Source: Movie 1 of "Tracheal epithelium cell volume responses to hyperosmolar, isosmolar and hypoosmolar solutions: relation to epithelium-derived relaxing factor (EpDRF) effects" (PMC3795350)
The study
The authors isolate epithelial cells from the tracheas of male Hartley guinea pigs by protease digestion and scraping, and measure how the volume of dispersed and of adherent cells responds to solutions of different composition and osmolarity, for comparison with airway smooth muscle relaxation.

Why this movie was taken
The file has no descriptive caption and the text does not cite it; it most likely belongs to the initial characterization of the cell suspension, which contains ciliated and non-ciliated cells, mainly single or as doublets. It appears to be a single-panel, transmitted-light view without fluorescent markers. The bright straight lines look like a counting-chamber grid, but the paper does not say so. The solution, any osmotic challenge and any dye present are not stated. 73 frames, 640 by 480 pixels; frame interval and scale are not given.

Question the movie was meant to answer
What do the dispersed cells and their surface structures look like, and what, if anything, do they do during the recording?

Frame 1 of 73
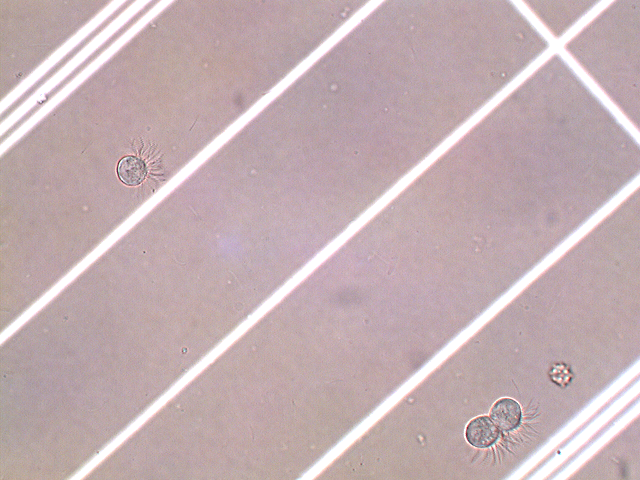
These are airway epithelial cells freed from the guinea pig trachea. In the intact lining, multiciliated cells stand as columns joined by junctions. Each apical surface carries many motile cilia, whose axonemal dynein uses ATP to bend them in coordinated strokes that move mucus. The epithelium also senses the osmolarity of the airway surface, and the study asks how its cells swell or shrink as that changes. Nothing here shows that an osmotic challenge is under way.

Protease and scraping have separated the cells, and without neighbours and matrix to hold them in columns they have rounded into near-spheres with granular cytoplasm. They still keep apical polarity: the lone cell bears its cilia as a tuft on one side, and the two cells of the doublet carry theirs along the same flank, as expected if they were neighbours whose junction survived digestion. Their smooth, unblebbed outlines suggest intact membranes, though this is no viability test. The smaller, knobbly body beside the doublet has no visible cilia; it could be a shrunken or dying cell, or a blood cell. Fine loose threads in the medium may be shed cilia. The cilia are splayed and individually resolved, but a single frame cannot show whether they beat.

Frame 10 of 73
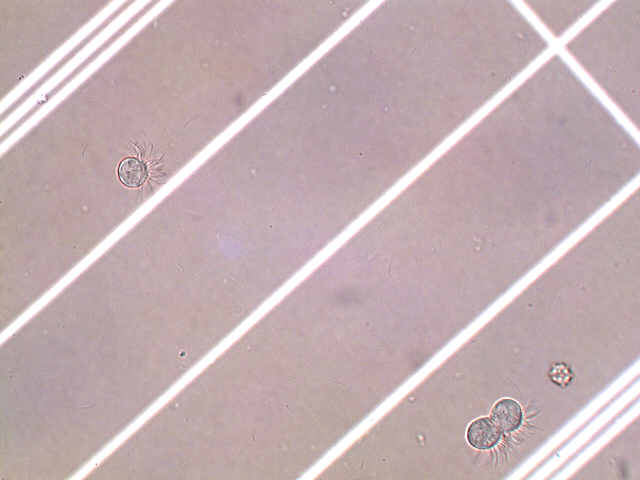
The cilia on all three attached cells change posture while their bodies barely move, so they are probably still motile. On the lone cell the fan regroups from one frame to the next, and some upper shafts look finely toothed, alternate image lines showing them in two positions. An interlaced camera draws a moving shaft this way, so these shafts probably moved within the recording of a single frame, which fits quick dynein-driven bending better than slow swaying in the medium. The frame interval is unknown and no full stroke can be followed, so beat frequency cannot be read. Both ciliated bodies shift slightly in the same direction while the knobbly cell stays put; weak drift or ciliary thrust could do this, with the knobbly cell stuck to the chamber.

The loose threads, about as long as the attached cilia, have moved and turned, and some that looked straight now look curved. That fits shed cilia tumbling freely, though other fibres remain possible.

Cell diameters and the doublet's contact are unchanged, so there is no visible swelling, shrinkage or blebbing.

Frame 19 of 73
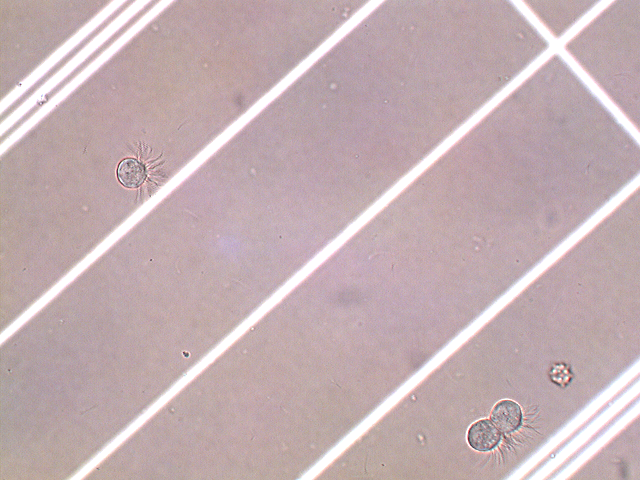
The cilia on all three cells keep moving without sweeping together, so no organised, mucus-moving stroke is visible. The lone cell's cilia regroup around the same broad fan, with the lowest bundle now reaching farther out, while the doublet's fringe changes less. The regrouping is almost as large between neighbouring frames as across the whole interval, and toothed shafts keep appearing on the lone cell. Each frame therefore seems to catch the cilia at an arbitrary point of a faster movement. Cilia in excised mouse trachea beat at about 9 strokes a second at rest (PMC2654158), and ordinary video would sample such a beat too sparsely to follow it. Slow or stalled cilia would instead keep a similar posture from frame to frame.

Small particles move in differing directions over these few frames, so Brownian motion hides any weak current, and no strong jet leaves the cilia.

The bodies keep their diameter, smooth outline and contact, so no volume response is visible.

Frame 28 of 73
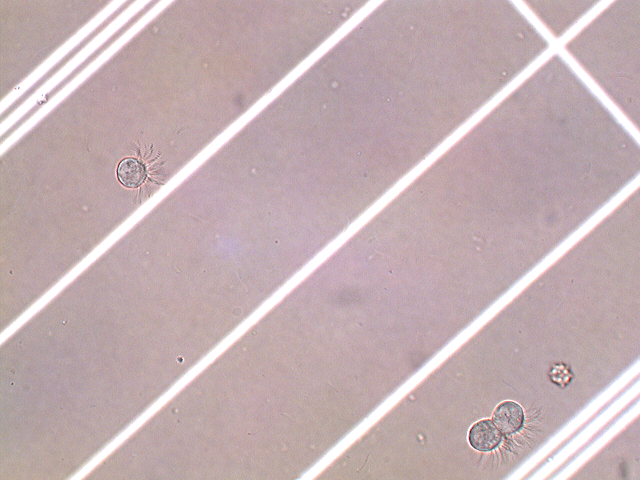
Dynein power remains the best explanation for the ciliary movement. On the upper cell of the doublet, much of the fringe leans one way, then back, with clear changes between closely spaced frames, and the lone cell's fan also regroups around an unchanged base. Mouse tracheal cilia isolated without ATP fluctuate by only about 0.2 µm, and added ATP restarts repeated beating (PMC11312401), so such wide changes of lean are unlikely to be thermal. A shared current is also a poor explanation, because neighbouring shafts move differently on the same cell. The strokes look loosely coordinated, but their frequency and full shape remain unknown.

The doublet creeps toward its ciliated side by a small fraction of a cell diameter, while the lone cell and the knobbly body barely move. Weak ciliary thrust or local drift could do this, with the knobbly body held by the chamber surface.

Diameters, outlines and the doublet's contact hold steady, so no volume response is visible.

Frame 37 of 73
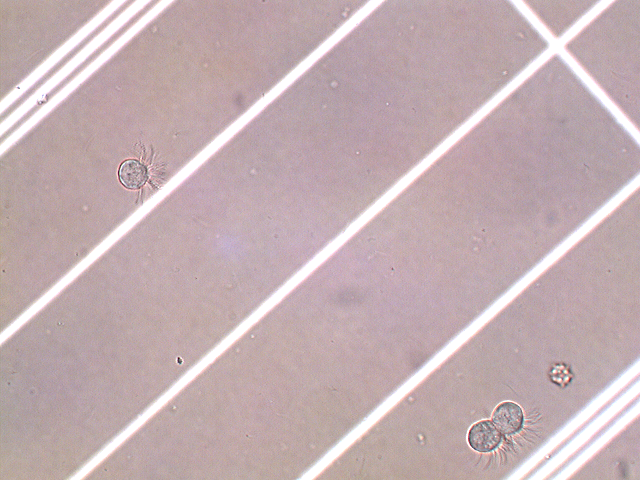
The attached cilia keep changing posture, most likely through dynein-driven bending, without a shared stroke. On the lone cell, the fan at this moment splits into separate bundles, some upper shafts look hooked or toothed near their tips, and the lower ones draw together. In the frames just before, the same cilia were grouped differently, so each bundle is a brief arrangement. Shafts bending out of step and crossing would produce this without any glue, although weak, short-lived adhesion is possible. Several cilia on the doublet's lower cell also look more curved.

The lone cell shifts slightly toward its ciliated side, whereas the doublet slides a little sideways and gains almost nothing in its ciliated direction. The bodies therefore do not simply follow where their cilia point. A thread just off the doublet's upper cell hardly moves, arguing against strong local flow, unless it is stuck.

The knobbly body keeps its evenly spaced projections, as a crenated red cell would. High salt, nearby glass and ATP depletion can all crenate red cells (PMC6474605), so the shape does not reveal the medium. The epithelial cells show no visible volume change.

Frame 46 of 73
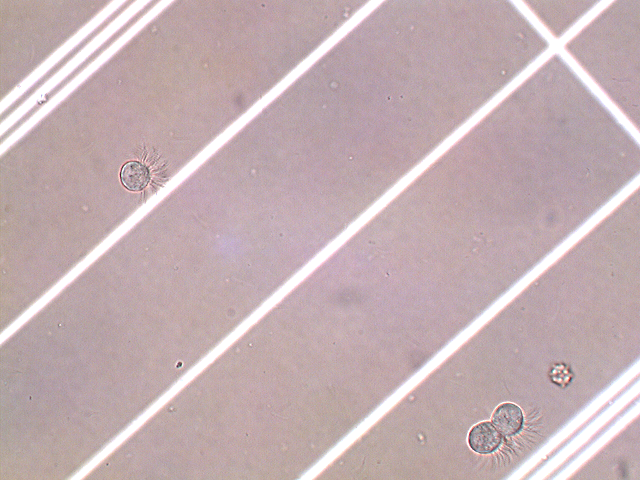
The lone cell's cilia are spread more evenly at this moment, with most shafts separate, but they regrouped many times in between, so this is one more posture of moving cilia. The doublet's fringe also leans one way and back between closely spaced frames, without the two cells moving in step.

Each fan stays rooted on the same side of its cell. In mouse airway multiciliated cells, networks of actin, intermediate filaments and microtubules lie directly beneath the apical membrane, where basal bodies sit (PMC5363704); that anchorage has probably survived dissociation. Rounding makes the shafts diverge, which may weaken the fluid coupling that helps closely packed cilia coordinate.

Both ciliated bodies move on by a small fraction of a cell diameter. The lone cell goes toward its ciliated side, while the doublet moves about half as far or a little more, in a direction partly shared with the lone cell. The thread beside the doublet also turns to a steeper angle and shifts the same way. Movement of cells and thread together points to slow drift of the medium, with any thrust from the lone cell added to it. The knobbly body does not move and is probably stuck.

Cell diameters are unchanged, with no visible volume response.

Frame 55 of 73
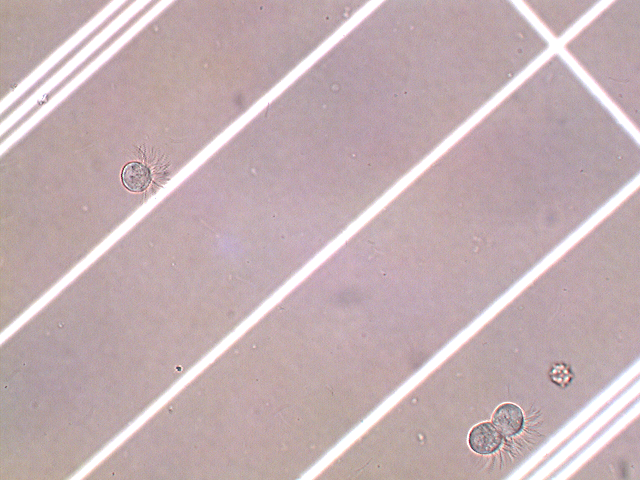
The three attached cells stay in the same state: their cilia keep bending, probably under dynein power, without building into a shared stroke. On the doublet's upper cell the fringe leans and recovers repeatedly, while the lone cell's fan opens and gathers within a frame or two. Toothed shafts are especially clear on the lone cell in this interval, and a few appear on the doublet's lower cell, so rapid movement is not confined to one cell. The lone cell again moves slightly toward its ciliated side, continuing its slow advance, while the doublet moves less.

The thread above the doublet's upper cell turns until it stands nearly upright. Its lower end lies about a quarter of a cell diameter off the outline, so no attachment is visible. A free thread, perhaps a shed cilium turning as it drifts, explains this well.

The outlines hold steady. In a sphere, a 10% volume change alters diameter by about 3%. The free rims of all three cells still match their starting size to within about 1%, so swelling or shrinkage of more than a few percent in volume is unlikely, though a smaller adjustment could go unseen.

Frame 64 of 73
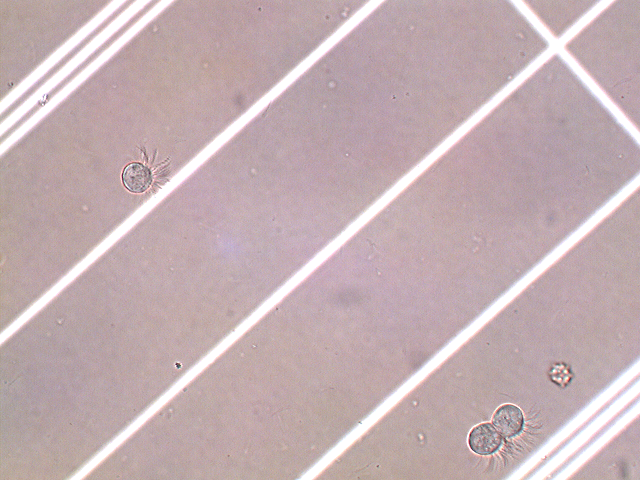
The lone cell's cilia happen to be grouped again at this moment, with an upper tuft, several side bundles and open gaps between them. Neighbouring frames show the gaps elsewhere, so the groups last about a frame, and the shafts are not stuck together. Out-of-step dynein-driven bending would bring neighbours together and part them again in this way; weak adhesion is possible but not needed. The doublet's fringe changes less, though some shafts on its lower cell are toothed as if moving fast, and the three cells still do not act together.

The thread beside the doublet's upper cell has tipped into a low arc over the cell's edge. A narrow gap still separates it from the outline, so it is probably turning freely in the medium, and its movement need not be dynein-powered.

The lone cell edges further toward its ciliated side. The doublet advances less, partly in the same direction, and most free particles drift that way too, so slow flow carries at least part of both movements. Diameters and smooth outlines are unchanged, so there is still no visible volume response.

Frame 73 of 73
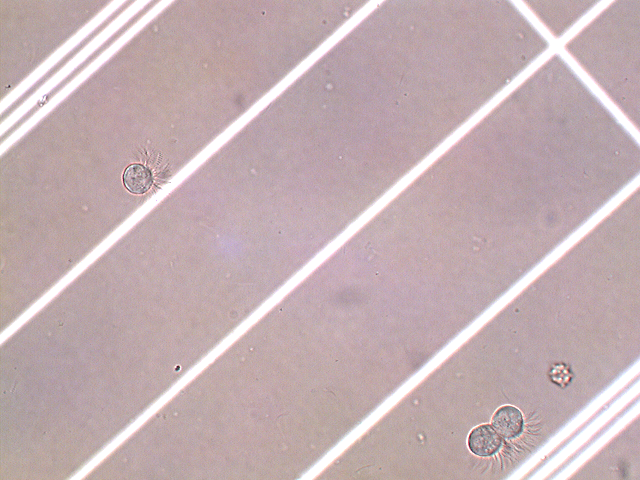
The cilia on the lone cell are still moving as the recording ends. The fan looks fairly even at this moment, but it has regrouped in almost every frame, so this is a passing posture. Several upper shafts are again finely toothed, alternate image lines catching them in two positions as an interlaced camera would. That favours quick, dynein-driven bending over slow passive swaying, though beat frequency still cannot be read. The doublet's fringe makes smaller changes of lean.

The thread beside the doublet's upper cell swings up from its low arc to a steeper tilt and lies closer to the outline. It can turn either way while drifting nearer, as a free thread would; contact with the cell cannot be seen.

The lone cell and the doublet each shift slightly again. Over the whole recording these small steps have added up to about a third of a cell diameter for the lone cell and a quarter for the doublet, while the knobbly body has stayed put. The cells keep their diameters, smooth outlines and, in the doublet, their contact. The movie therefore ends with polarised cells whose cilia are very probably beating, without a visible shared stroke and without a visible volume response.

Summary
Airway multiciliated cells move mucus with dynein-driven cilia rooted in an apical cytoskeleton. Protease and scraping have freed these cells from the trachea and rounded them. Each still keeps its cilia on one side, and the doublet keeps its contact, from frame 1 to frame 73. The lone cell's fan takes a new posture in almost every frame, and in well over half the frames some of its shafts are drawn in two positions on alternate image lines, for example at frames 3, 48 and 73. That is how an interlaced camera records a fast-moving shaft. The cilia are therefore very probably beating, but too fast for this sampling, and no shared stroke is visible. The doublet's fringe changes lean less, although its lower cell also shows such shafts at frames 52 and 57.

The lone cell advances by about a third of a cell diameter and the doublet by about a quarter, in broadly similar directions. Most free particles drift the same way, so slow flow explains the shared part. The lone cell also moves sideways toward its cilia, which the particles do not share on average, so thrust may add to its movement. The knobbly body stays put, probably stuck. Epithelial cell diameters do not visibly change.

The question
The movie answers this partly. It shows appearance clearly: frame 1 already reveals rounded, granular, smooth-edged cells with one-sided cilia, one single and one doublet, plus a knobbly body without visible cilia. The epithelial cells are about a fifth as wide as the spacing between the single chamber lines, or about 10 µm if those lines are 50 µm apart, which is a guess. It also shows that the cilia move, most plausibly by active bending, but beat frequency and full strokes cannot be read without the frame interval. No swelling, shrinkage or blebbing is visible. The cells' free rims match their starting size to within about 1%, so a volume change of more than a few percent is unlikely. Since no solution change is documented, the movie does not test osmotic volume regulation.

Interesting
First, doubled shafts are far commoner on the lone cell than on the doublet. This could mark a difference in motility, but shafts seen side-on and in sharp contrast also show doubling best. I am fairly confident that the movement is fast, and not confident that the cells differ. High-speed progressive imaging, with ATP depletion as a control, would test both.

Second, the lone cell's cilia seem to clump and separate, but widely spaced frames merely sample a faster movement, and each grouping lasts about a frame. Out-of-step bending is enough to explain it. Rounding may spread the cilia and weaken their hydrodynamic coupling, or weak adhesion may contribute. Comparing intact sheets with rounded cells, and washing with a mucus-reducing agent, would separate these.

Third, the knobbly body resembles a crenated red cell and keeps its projections throughout. High salt, nearby glass and ATP depletion can each produce that shape (PMC6474605), or it could be a dying epithelial cell. Its identity is uncertain; a red-cell marker such as glycophorin, measured osmolarity and albumin-coated glass would help decide.

